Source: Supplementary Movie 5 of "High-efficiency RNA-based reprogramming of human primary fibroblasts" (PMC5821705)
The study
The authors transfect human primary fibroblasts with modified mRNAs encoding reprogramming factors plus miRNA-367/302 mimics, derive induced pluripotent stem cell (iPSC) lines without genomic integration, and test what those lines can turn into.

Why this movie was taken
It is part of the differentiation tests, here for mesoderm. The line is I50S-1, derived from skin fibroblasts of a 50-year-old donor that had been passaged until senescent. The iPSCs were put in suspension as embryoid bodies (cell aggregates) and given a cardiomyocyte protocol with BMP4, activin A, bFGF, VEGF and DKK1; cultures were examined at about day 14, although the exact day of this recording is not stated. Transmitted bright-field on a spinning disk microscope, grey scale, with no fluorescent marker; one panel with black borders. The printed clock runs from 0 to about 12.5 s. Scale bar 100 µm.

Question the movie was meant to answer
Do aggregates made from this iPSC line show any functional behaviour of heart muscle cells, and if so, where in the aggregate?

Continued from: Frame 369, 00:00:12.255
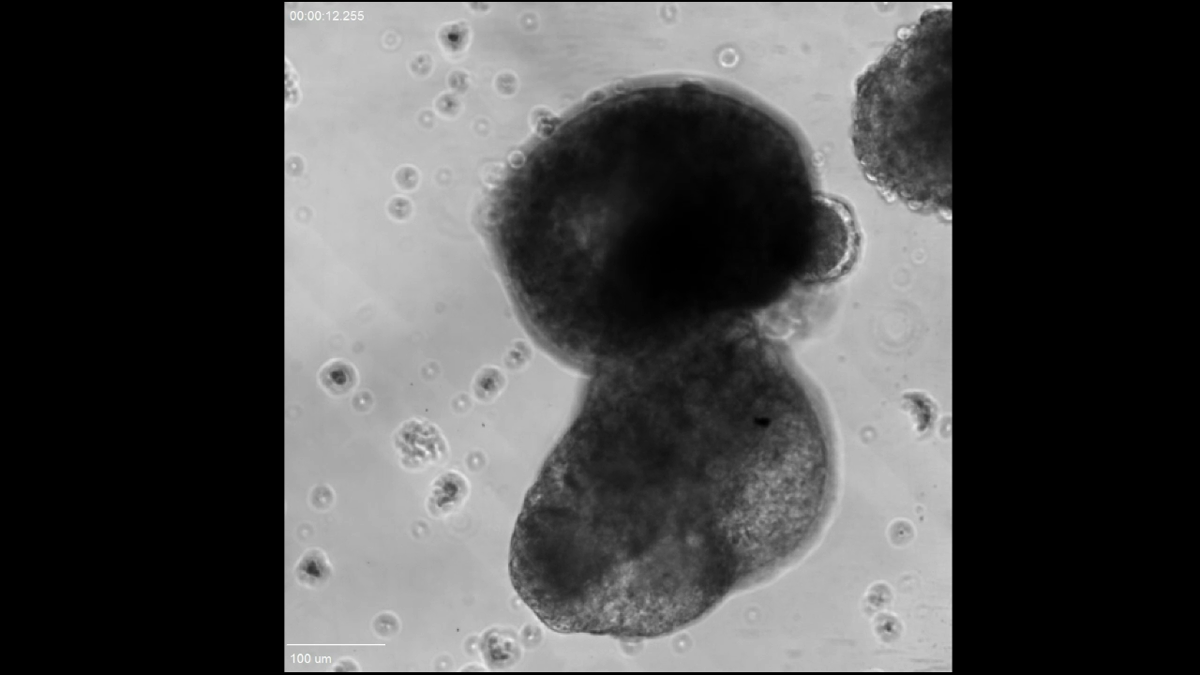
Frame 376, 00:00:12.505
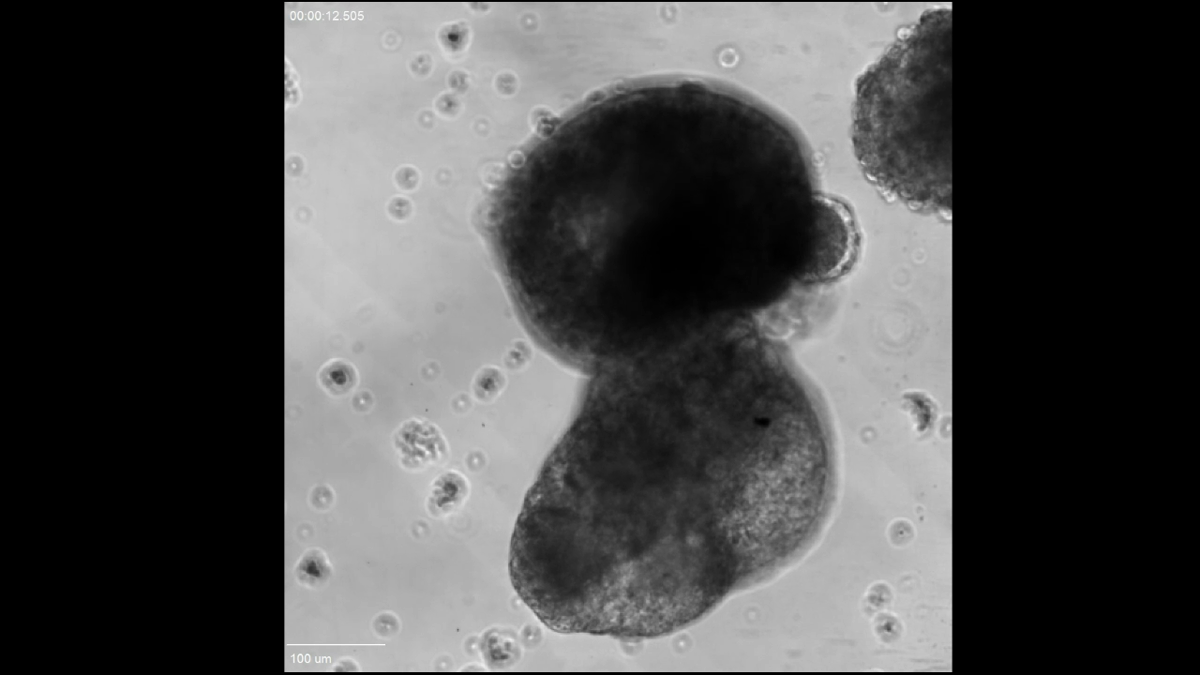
The upper lobe stays at rest. Over this last quarter second its borders, the bud, the cells attached to the flank and the paler patch do not visibly move, so the quiet period has now lasted about 0.75 s. The lower lobe and the separate aggregate are still too.

This stillness fits the rhythm, because the sixth beat is not due until about 13 s and no early or extra twitch breaks the pause. The contractile cells are probably relaxed, with calcium low, while pacemaker cells drift toward threshold. Bright-field would not show that electrical step, so a motionless lobe does not mean inactive cells. The recording ends before the next contraction can be tested, leaving five beats and four similar intervals as the evidence for spontaneous pacing.

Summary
This embryoid body beats by itself, as immature heart muscle does. In such cells, pacemaker depolarisation opens calcium channels, calcium makes sarcomeres shorten, gap junctions recruit neighbours, and calcium clearance lets the tissue recoil. None of these steps is visible here; the movie shows only the mechanical result.

The tissue was quiet at 0 s, then contracted five times, beginning at about 0.5, 3.0 and 5.5 s and shortly after 8.0 and 10.5 s. That is one beat every 2.5 s, about 24 per minute. In each beat the neck's notch drew in and the neighbouring flank of the lower lobe bulged by about 2 to 4 µm. The dense upper lobe turned about its attachment: the bud rose 3 to 4 µm while the opposite flank sank toward the neck. Recoil was uneven: the neck-side flank of the lower lobe recovered first, the bud then dropped about 2 µm past its resting level, and the flank opposite the bud swung outward and returned last. Motion took about 1.25 s per cycle, followed by similar rest, and by 12.5 s the lobe was back near its starting shape. The lower lobe's far end moved less than 1 µm, and the separate aggregate never visibly beat.

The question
Partly. Yes, an aggregate from this line shows functional behaviour typical of cardiomyocytes: fast, repeated contraction with no visible trigger. Rest at 0 and 12.505 s, contraction at 8.255 and 10.756 s, and the bulged turning phase at 3.501 s show it. Most loose cells and the separate aggregate stay put, which argues against stage drift.

As to where, the largest movement is in the dense upper lobe, but that does not make it the source. In the three beats whose onset was caught, the neck and the adjoining flank of the lower lobe were among the first parts to move, and at 5.5 s they were the only ones. The contractile cells therefore probably lie in or near the neck, swinging the upper lobe, but cells in its opaque core could contribute. Bright-field cannot prove cardiac identity, and one aggregate cannot give differentiation efficiency.

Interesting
First, movement has an order: neck and lower lobe's near flank, then bud, then the outward swing of the flank opposite the bud. This could be excitation spreading from a pacemaker near the neck, or one contraction there followed by passive swing and rebound. The order is well supported within quarter-second sampling, its cause is not. Fast calcium imaging with volumetric motion tracking, with and without blebbistatin, could separate electrical from mechanical delay.

Second, the lower lobe joins in only near the neck. Its far part may lack cardiomyocytes, lack electrical coupling, or contract too weakly to see. I am fairly sure of the difference, unsure of the reason. Calcium imaging, troponin and connexin-43 staining, and pacing the far end could tell.

Third, the rhythm is slow but steady, which suggests one dominant pacemaker. In three of the study's other movies, aggregates from other lines (IN2-1, IN2-2 and I50-2) beat about once every 2 to 2.6 s, so slowness is not special to this senescent-donor line; shared immaturity or cooling is more likely. In other work, one iPSC-cardiomyocyte sample beat 29 times a minute at 24 °C and 78 at 36 °C (PMC10098744). Longer recordings at controlled temperature and ivabradine to block HCN current would test this.

